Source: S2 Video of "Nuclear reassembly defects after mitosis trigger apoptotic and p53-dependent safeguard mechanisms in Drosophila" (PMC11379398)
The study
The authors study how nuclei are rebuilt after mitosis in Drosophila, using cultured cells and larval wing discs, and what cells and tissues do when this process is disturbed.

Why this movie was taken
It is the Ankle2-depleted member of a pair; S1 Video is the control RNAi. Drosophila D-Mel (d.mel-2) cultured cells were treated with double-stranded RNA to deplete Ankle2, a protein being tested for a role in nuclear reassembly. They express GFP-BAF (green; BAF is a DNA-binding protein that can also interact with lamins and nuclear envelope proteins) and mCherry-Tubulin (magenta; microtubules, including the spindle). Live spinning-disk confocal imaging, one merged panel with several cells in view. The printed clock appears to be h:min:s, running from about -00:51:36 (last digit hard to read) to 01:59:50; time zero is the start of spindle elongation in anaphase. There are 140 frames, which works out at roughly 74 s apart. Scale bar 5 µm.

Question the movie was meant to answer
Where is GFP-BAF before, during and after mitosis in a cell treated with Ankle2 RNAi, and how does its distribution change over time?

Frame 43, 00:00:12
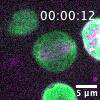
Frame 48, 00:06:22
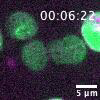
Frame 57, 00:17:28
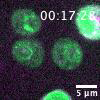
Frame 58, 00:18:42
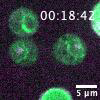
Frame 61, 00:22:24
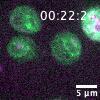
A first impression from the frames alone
Cell division proceeds while BAF misses its early loading on chromatin. Seen: the spindle elongates and the cell divides by about 00:06, but no BAF-coated core, cap or rim appears. The first weak streaks come at about 00:11 and an uneven loop at about 00:17. My notes on the control record BAF on both masses within about five minutes. Established: BAF must be dephosphorylated to bind DNA well, and Ankle2 homologues promote this. Inference: mitotic exit is uncoupled, since cytokinesis runs on time while BAF-dependent nuclear assembly does not. Late BAF may arrive through membrane partners after the window for wrapping chromatin as one mass has closed.

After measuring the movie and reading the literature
Cell divides without BAF coating its chromosomes
In the one Ankle2-depleted fly cell that divides in this movie, the cell splits in two but the DNA-binding protein BAF does not flood onto the separated chromosomes, and only weak, uneven strands appear about nine to fourteen minutes after anaphase begins, which is what the source paper already shows and measures.

Three tests this claim would need cannot be run here: DNA imaged with BAF in depth, cytokinesis timed in many cells, and a membrane marker for late BAF. What can be counted is one dividing cell per condition.

In the one control cell, BAF stays in the cytoplasm until late anaphase and then moves onto both chromosome masses: rings at +3:59, solid bright masses at +5:13, a peak at +6:27. A nucleus-sized disk goes from 1.2-1.3 times the cell median to 5.3 times, and the cytoplasm empties.

In the one Ankle2-depleted cell that divides, neither daughter does this. The disk is flat at 1.45-1.50 from +1:26 to +6:22 and the cytoplasm stays full. Streaks and then an uneven loop appear at about +9 to +14 min. That onset is soft: the disk never rises above its metaphase value of 1.7, and one daughter's texture is slightly raised at +7:36. The same cell had a clear BAF rim before mitosis, so weak labelling is not the reason.

The movie plane is doubtful in these very frames. Tubulin contrast collapses and no midzone is seen, so S2 alone could not exclude chromosomes outside the plane. Fig 1E shows the same field at the same times with the midzone in view, and BAF is still not enriched. That view also counts against 'on time': the neck is open at 6.1 min, with a bridge at 12.3 min. In the movie plane the neck closes one to two frames after the control. The control keeps a bridge too. Division without BAF loading is seen; its timing is undecided.

The cause is the paper's own result, not something this movie tests: Ankle2 is needed to dephosphorylate BAF. Phospho-BAF rises without it, and non-phosphorylatable BAF binds chromosomes and restores Lamin despite its loss. The paper states that BAF never becomes strongly enriched in telophase and aggregates later, and plots 12 RNAi and 15 control cells, including the small slow rise by about 10 min. A later fly paper finds diminished and delayed BAF recruitment when Ankle2 cannot bind PP2A, and a review describes the same role in worms and human cells. The single Lamin pair agrees in direction.

That late BAF comes through membranes after a wrapping window has closed is speculation. The finding is real and expected, and it is the published point of this movie, so it scores low.

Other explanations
1. Focal plane: BAF is on chromosomes outside the plane. About 4% as the whole account. For: tubulin is lost in frames 45-50, and no chromosome-shaped shadow is seen; the movie alone cannot exclude it. Against: the Fig 1E view containing the spindle lacks BAF enrichment at 2.5-6.1 min; cell median green stays at 74-85 in RNAi but falls from about 108 to 47-51 in the control as BAF moves; 12 cells are plotted. It very probably does affect how S2 shows the neck and midzone (about 85%).

2. General delay of mitotic exit as sole cause. About 3%. For: neck closure one to two frames later, open neck in the figure at 6.1 min. Against: spindle elongation and furrowing proceed, no burst comes within the two hours filmed, and BAF-3A is on chromosomes. A modest delay alongside the BAF failure is possible (about 25%).

3. Off-target RNAi. About 2%. Against: a later paper reports that Ankle2-GFP rescues nuclear defects and BAF hyperphosphorylation in cultured fly cells. That is not a rescue of the live burst itself.

4. Weak label, noise or bleaching. About 1%. Against: the same cell has a clear BAF rim before mitosis and steady green through division. For: the movie is noisy and compressed, which limits the onset time.

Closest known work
Nearest: PMC11379398, the source (opened). Same cell, same finding, plotted in 12 cells. Left as new: only the wording 'uncoupled' and the missed-window idea, both untested.

PMC11835388 (opened). Fly embryos with Ankle2 that cannot bind PP2A show BAF recruitment 'strongly diminished and delayed', and BAF kept longer at the spindle envelope. Same direction; embryos instead of cultured cells, and a mutant rescue instead of simple depletion.

PMC11103583 (review, opened). Summarises Asencio 2012 and Snyers 2018: loss of LEM-4L/ANKLE2 in worms or HeLa cells impairs BAF-chromatin association. Same role, other species. The two primary papers were not opened.

PMC10353892 (opened). Inhibiting PP2A-Tws in fly embryos delays BAF and otefin recruitment, and nuclei reassemble later. Same late arrival, different perturbation.

PMC7438335 and PMC10668030: title and abstract only.

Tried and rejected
- Watershed segmentation split the bystander cell and sometimes merged clock or neighbour pixels, so I relied on masked disk and texture measures.
- A dark chromosome shadow to place the DNA in the RNAi halves was not resolved; this counts against reading S2 alone.
- The disk ratio as a late-onset detector failed: late values equal metaphase.
- A numerical match of Fig 1E panels to movie frames was impossible, since the figure is not in the sandbox. Field and time were matched by eye from the bystander cells and 74 s steps.
- Red signal at nuclear rims in S1 is partly white overlay and compression of green, so it was not read as tubulin.
- Lamin in S3 and S4: unknown display scaling and varying mask area, so supporting only.

